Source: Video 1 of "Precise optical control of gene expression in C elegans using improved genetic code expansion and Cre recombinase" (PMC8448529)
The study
The authors build a light-activated (photocaged) Cre recombinase for living C. elegans. Cre carries a photocaged lysine (PCK) in its active site; 365 nm light removes the cage, and Cre can then switch on a loxP-controlled target gene, here an optogenetic channel.

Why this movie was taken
It is part of the behavioural testing of the optimised Cre (optPC-Cre). Worms carry optPC-Cre and a floxed channelrhodopsin target (ChR2::mKate2), both under the glr-1 promoter, active in glutamatergic neurons including command interneurons. They were fed PCK from the L1 stage for 48 h, uncaged with 365 nm light, then kept about 24 h on plates with all-trans-retinal (ATR), the cofactor ChR2 needs. A companion movie shows worms without ATR. A group of worms moves freely on a bacteria-seeded agar plate, filmed in greyscale as a single panel; fluorescence is not shown. The assay used 1 s of 470 nm light over the plate (150 mW/cm2). Frame interval and scale are not stated.

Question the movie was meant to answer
Does the worms' movement change when the blue light is delivered, and if so, how?

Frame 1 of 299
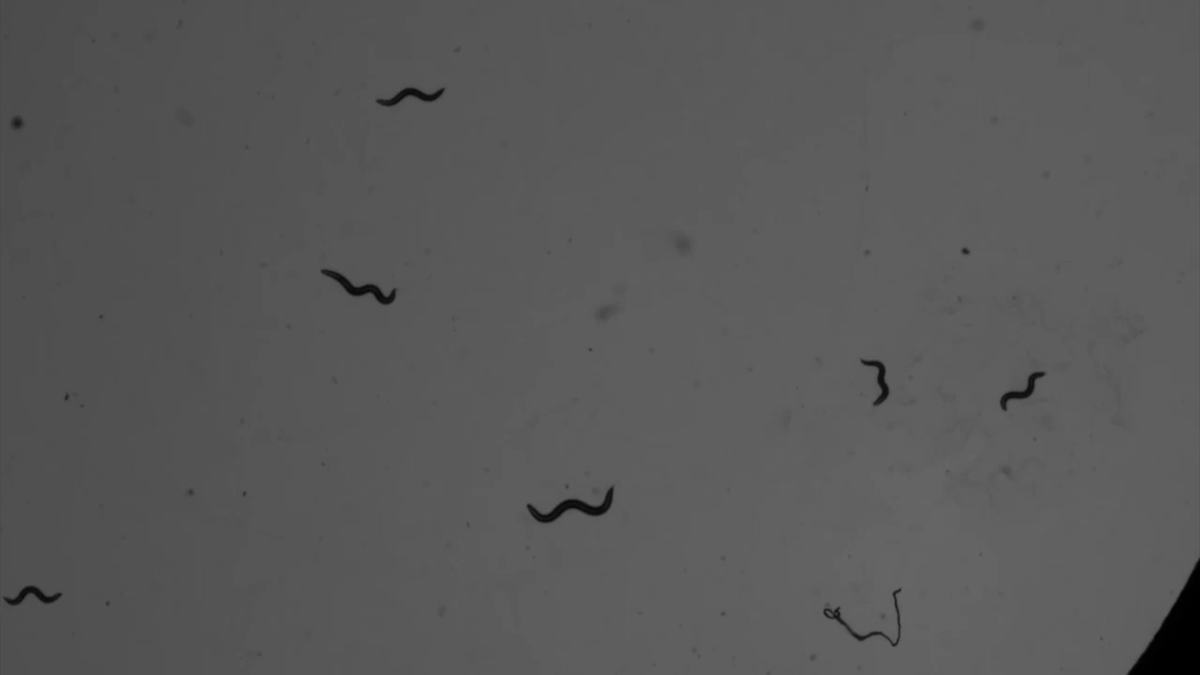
Six worms lie on the agar with their bodies bent into the alternating dorsal and ventral curves of crawling. Body-wall muscles make each bend, contracting on one side while the other relaxes. Motor neurons drive them, and from other work, command interneurons bias the direction: AVB and PVC promote forward crawling, while AVA, AVD and AVE promote reversal. The glr-1 promoter is active in many of these cells, including AVA.

In neurons where uncaged Cre has removed the floxed stop, ChR2 should now be present and, with retinal bound, ready to pass depolarising cations under blue light. The pulse therefore asks whether Cre switched on enough functional channel to override the worm's own choice of direction. Since the promoter covers both forward and backward command cells, the outcome is not trivial, but strong AVA drive would predict reversal.

For now the animals appear to be in their baseline state: their waves are smooth, none is tightly coiled or rigidly straight, and they point in different directions, as expected without a shared stimulus. Nothing indicates that the blue light is on. A single frame cannot show who is moving or which way, and the dark silhouettes cannot reveal which neurons express ChR2.

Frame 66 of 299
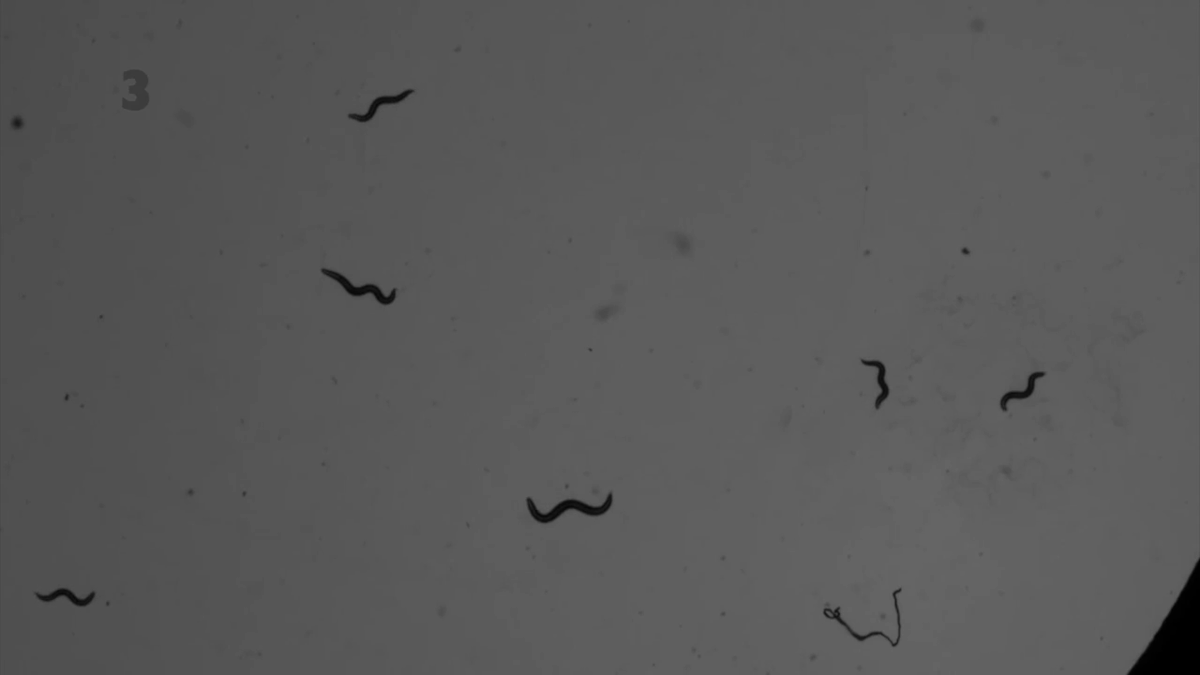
The group is still in its unstimulated state, split between roaming and near-standstill. Two animals crawl: the uppermost and the one at the lower left each advance about half a body length in opposite directions. The uppermost worm forms new bends at its leading end and the rest of its body follows, so it is probably moving forward, with AVB/PVC drive favoured and motor neurons passing the wave along the body-wall muscles.

The other four stay almost in place; the largest only reshapes its ends slightly. My earlier note described all six in crawling postures, but a bent body can also be a resting one. On food, worms are known to alternate roaming with dwelling, which serotonin and PDF signalling help set, so these four are probably dwelling.

The "3" is probably a countdown to the light. With no shared change yet, any ChR2 response must stand out against two different baselines: reversing a moving worm, or starting a still one.

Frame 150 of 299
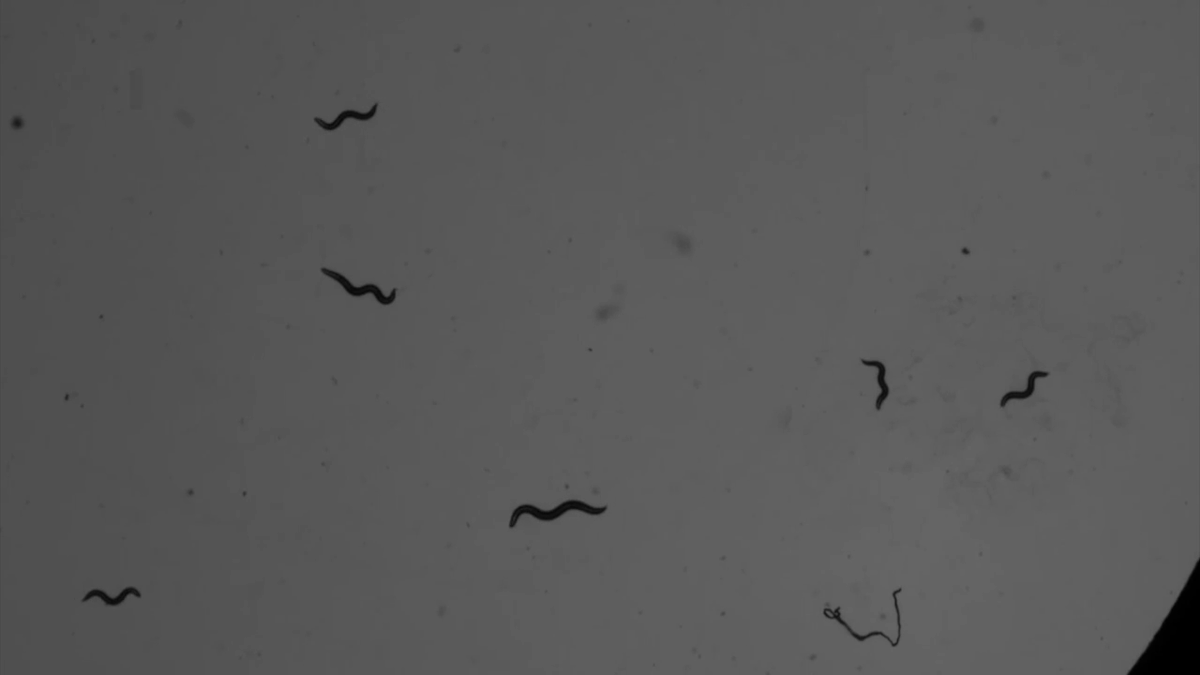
The group is still running on its own circuits. Neither steady crawler reverses as the countdown passes through 2 and 1 and fades, and nothing shows the light is on, so the pulse is probably imminent. The uppermost and lower-left worms keep opposite courses, each covering about half to most of a body length as bends travel along the body. This sustained drive, probably forward, gives a useful baseline: an abrupt reversal in both would be hard to call coincidence.

The largest worm is not simply still, as I suggested. It relaxes its deep end bends into a shallower wave and creeps about a sixth of its length before slowing. The far-right worm, still at first, starts sliding slowly along its own curve from about frame 124, its narrower end leading, and covers nearly a tenth of its length. If that end is the tail, this is a slow spontaneous reversal, as dwelling worms are known to make, so backing alone will not prove a light effect; timing must.

The other two hold their postures unchanged. Dwelling worms usually keep moving the head, so these may be quiescent. Their command interneurons could still respond to ChR2, and movement at the pulse would reveal it.

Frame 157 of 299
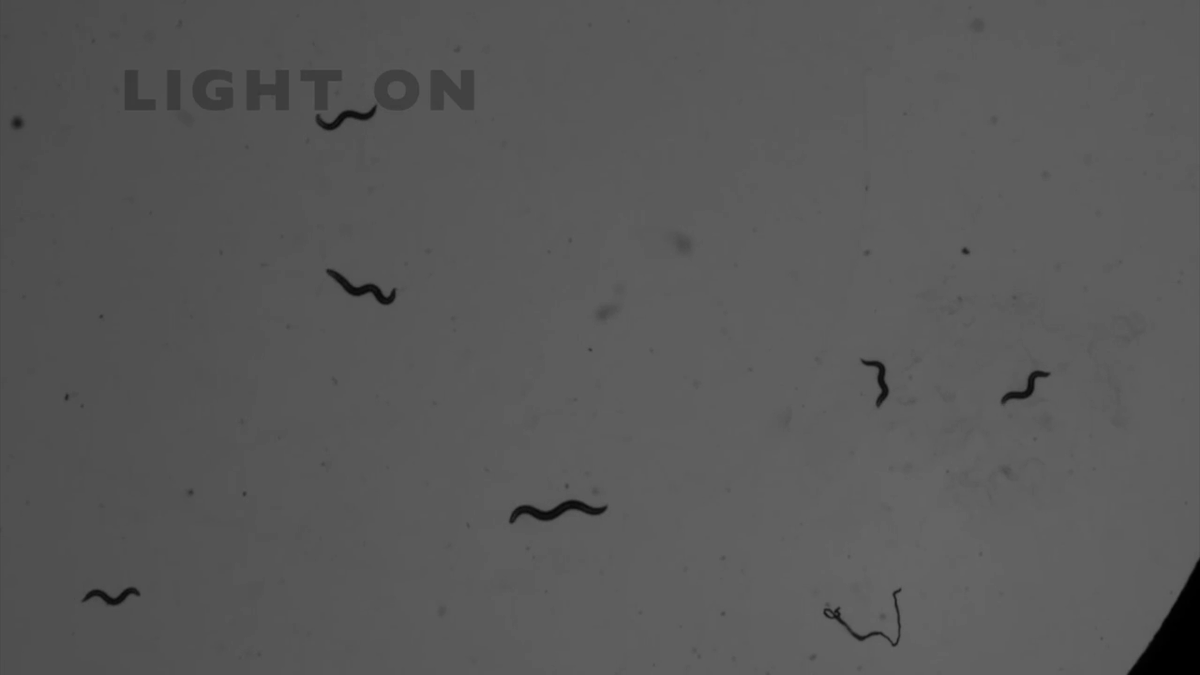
The blue-light pulse is now marked, and most of the group changes at the same moment, as a shared command to reverse would predict. The lower-left worm halts its steady glide and, by frame 157, slips back by about 2% of its length. The largest worm draws in its leading end by a similar step. The worm below the uppermost one, motionless until now, pulls in its straighter end by several percent and starts to shift toward its hooked one. The two right-hand worms slip 2–3% toward their narrower ends, although the far-right one was already drifting that way. The uppermost worm stops advancing and its leading tip curls and pulls in.

In the two crawlers the leading end is blunt and the trailing end tapers finely, as expected of head and tail. By the same shape, the ends now withdrawing in the others are probably heads. This fits the onset of reversal: ChR2 would depolarise AVA, which excites A-type motor neurons (PMC5780044).

The steps are still small, and plate brightness does not change, so the caption is the only marker of the light. Yet simultaneous starts in moving and motionless animals are hard to explain as separate spontaneous choices.

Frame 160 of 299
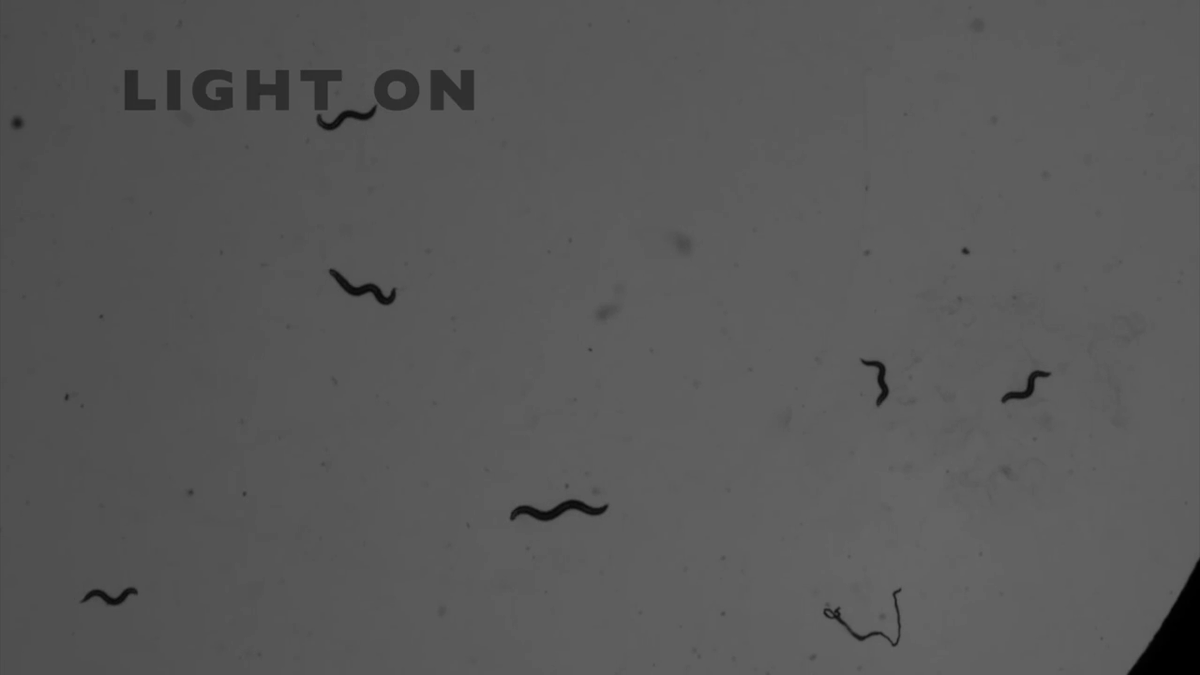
The reversal spreads along the bodies while the caption is still strengthening. The lower-left worm shifts as a whole by 2–3% of its length with its left end leading. Before the light its right end led, so it has reversed, and its motor circuit is now running the wave in the opposite direction. The largest worm's head end draws in by a similar amount, the worm below the uppermost one continues to slip toward its hooked end, and the far-right worm moves about 2% toward its narrower end.

Withdrawal continuing in the same direction in several animals makes a one-frame head twitch unlikely. In most of them the far end has barely moved yet. The fluid-filled body resists compression, so the bends must deepen for a moment before the tail is pushed out. A-type motor drive could do this, and so could brief co-activation of forward and backward command cells, since glr-1 covers both.

The uppermost worm does not travel, but its head tip keeps drawing in slightly. Its forward run has therefore stopped, which could be the pause before a reversal.

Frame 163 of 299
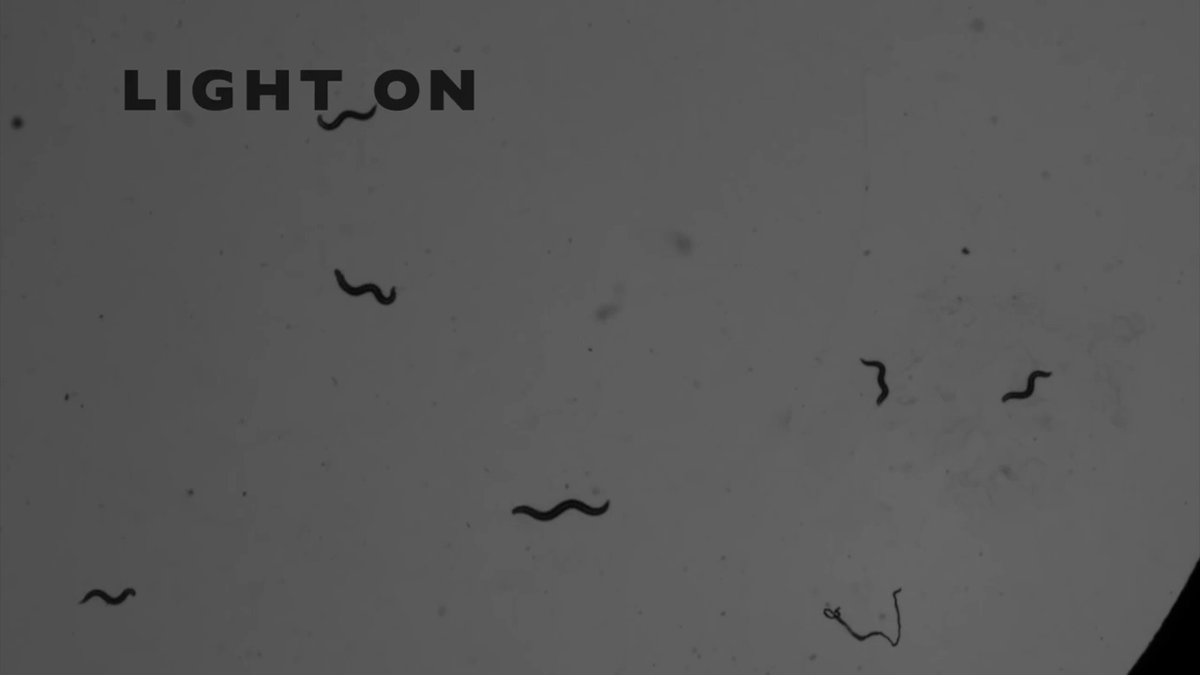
The animals keep backing, and some now bend the head as it withdraws. The largest worm slips another 3–4% of its length tailward. The lower-left worm backs at about the same pace, so ChR2 drive has replaced its forward wave rather than left it running. Its head tip starts to hook downward.

The worm below the uppermost one swings its tapered head end inward and points it more steeply, while its far end shifts only slightly. Body-wall muscle must be contracting on one side of that region, and whole-body shortening is less likely. This bend is not a retraced part of its old, straighter track, so head motor neurons probably made it. In other work the glr-1 promoter is also active in the head motor neurons RMD and SMD (PMC3431400), so ChR2 could bend the head directly while AVA drives the body backward.

The uppermost worm's head tip draws in further with its body still in place. The two right-hand worms slip only 1–3% more. The direction is therefore shared, while its strength differs between animals; uneven Cre activation could contribute.

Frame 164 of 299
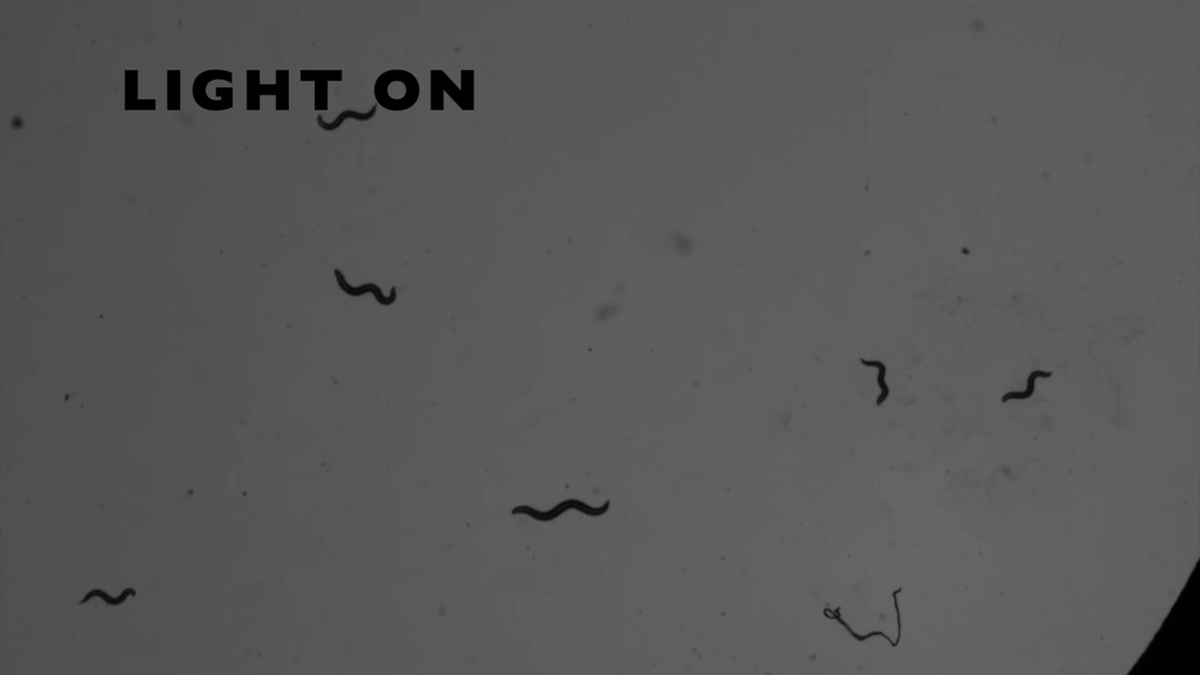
No worm changes posture or position, but this frame repeats the previous image of the animals and only the caption darkens. The stillness is therefore not a light-induced halt and carries no new information about the motor circuit. The backing already under way in most of the group stands as it was, neither strengthened nor weakened.

The ongoing biology to watch is whether the bends now travel from tail to head. AVA drive through A-type motor neurons should carry whole bodies backward along their own curves, whereas co-activation of forward and backward command cells would leave the worms tightened in place.

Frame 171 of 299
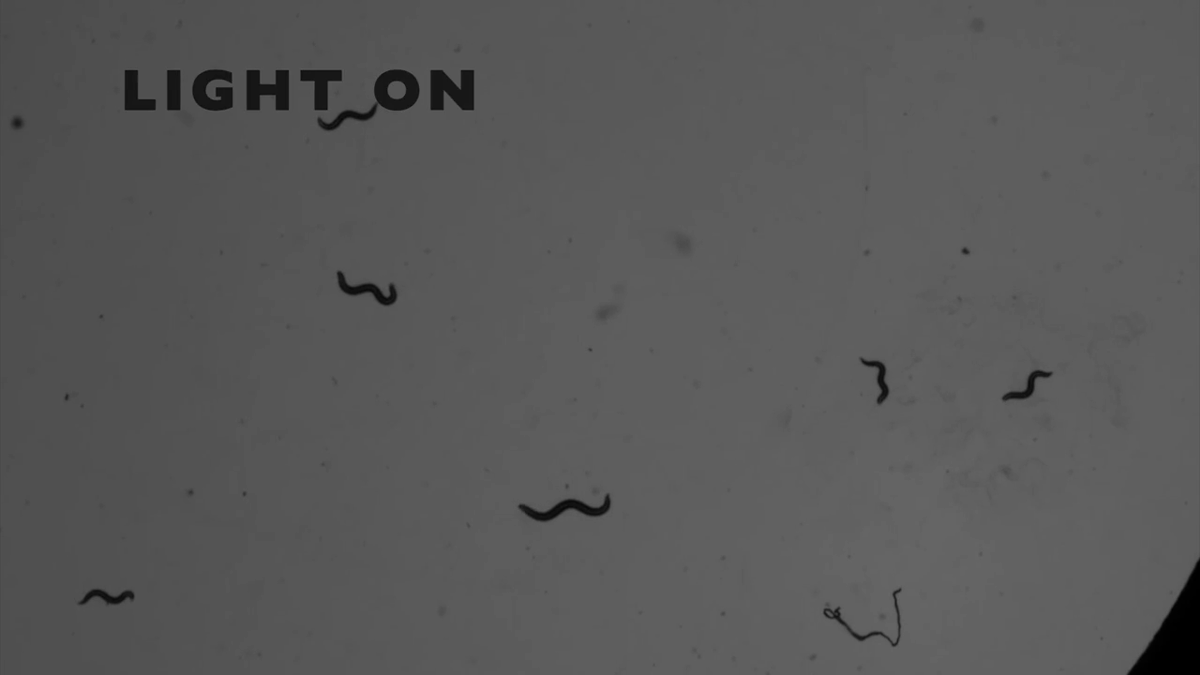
The largest worm is now clearly reversing: it slides about 6% of its length back along its own curve, its head end drawing in by about a tenth while its tail pushes out and curls up by about 7%. Movement at both ends means the bends are carrying the body along, as A-type motor neurons do in backward crawling, rather than the muscles only tightening in place. Co-activation of forward and backward cells causing a stall is therefore less likely here.

The worm below the uppermost one does the same more slowly: it slips about 3% tailward, and its hooked tail end starts to rise. The lower-left worm backs about 3% more and then pauses, while its head tip hooks down further. The uppermost worm keeps its body in place, but its tail tip begins to edge outward, the first hint that it too is backing. The two right-hand worms nearly hold still.

The animals that have moved most share the tailward direction. The response is slow and unequal in size, and it continues as the caption starts to fade.

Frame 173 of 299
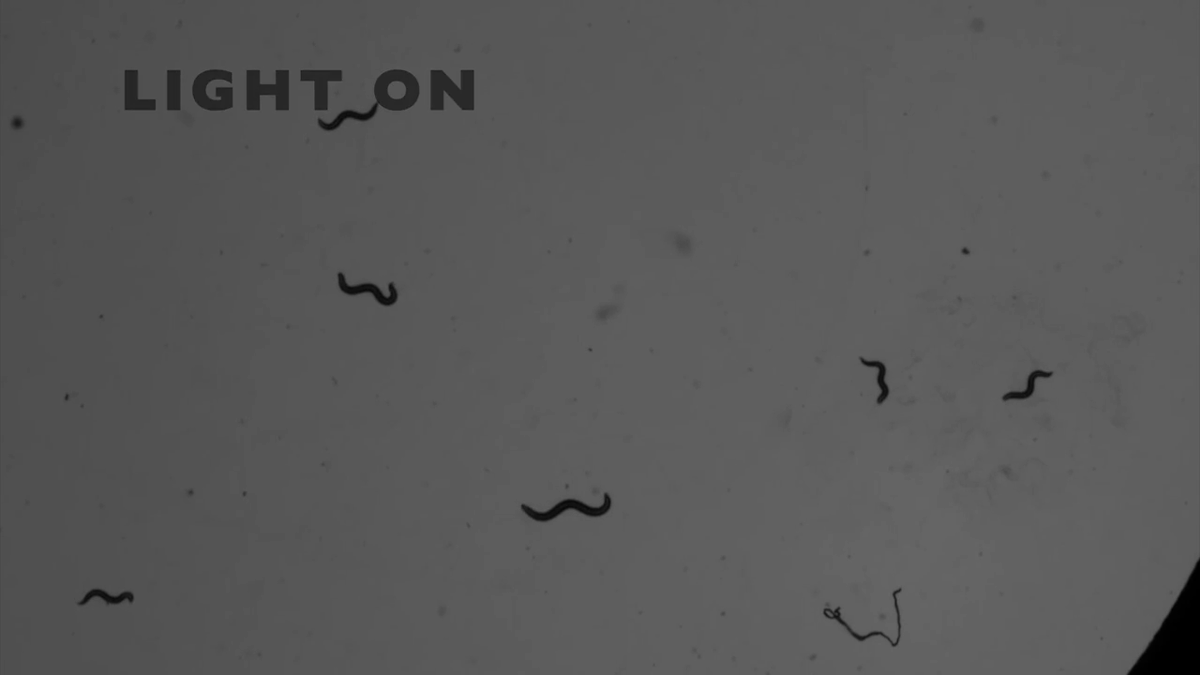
The reversals continue at a low pace, and the interval is too short to show more than one small step. The largest worm and the worm below the uppermost one each slip another 1–2% of body length tailward, about the same step as in earlier moments. Their withdrawal has not stalled, so A-type motor drive is probably still acting.

The lower-left worm makes no measurable movement. It had backed by about a tenth of its length and then paused, with its head still bent down, so its reversal drive may be weaker or its wave may be between steps. The uppermost worm keeps its body in place, and the two right-hand worms barely shift.

The caption is fading but does not show when ChR2 current ends. The channel closes within tens of milliseconds of darkness, so backing that outlasts the light would have to be carried by the circuit itself.

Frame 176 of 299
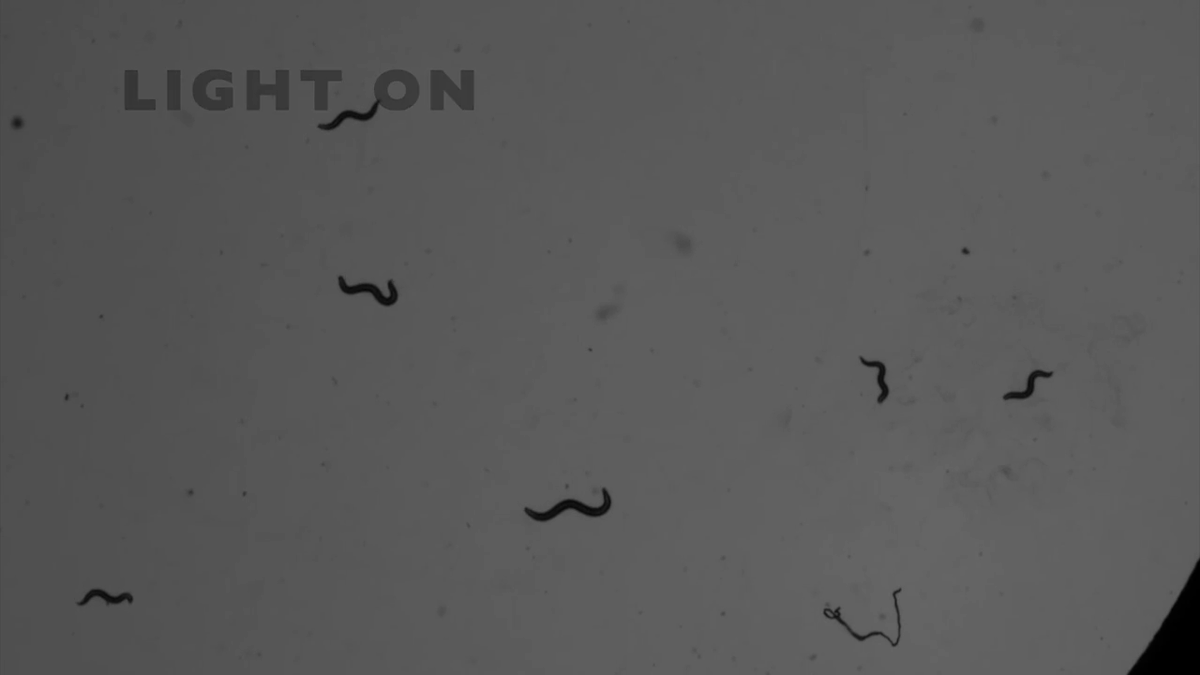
The backward slide strengthens in several worms. In the worm below the uppermost one, the head end draws in by about 3% of its length while the opposite tip extends outward by the same amount. The largest worm slides about 4% tailward with both ends moving. Matching movement at both ends shows bends passing along the body, so a sustained stall from command-cell co-activation remains unlikely. The lower-left worm leaves its pause and backs by 2–3% again.

The withdrawing ends are probably heads, because they are the blunter ends, and in the two crawlers and the largest worm they led before the light. This is therefore reversal, as expected if ChR2 in AVA recruits A-type motor neurons.

The uppermost worm's curled head swings the other way by about a tenth of its length. Muscle on the inside of that curl relaxes while the opposite side contracts, a head sweep rather than travel. The two right-hand worms slip only 1–3%, still toward their narrower ends.

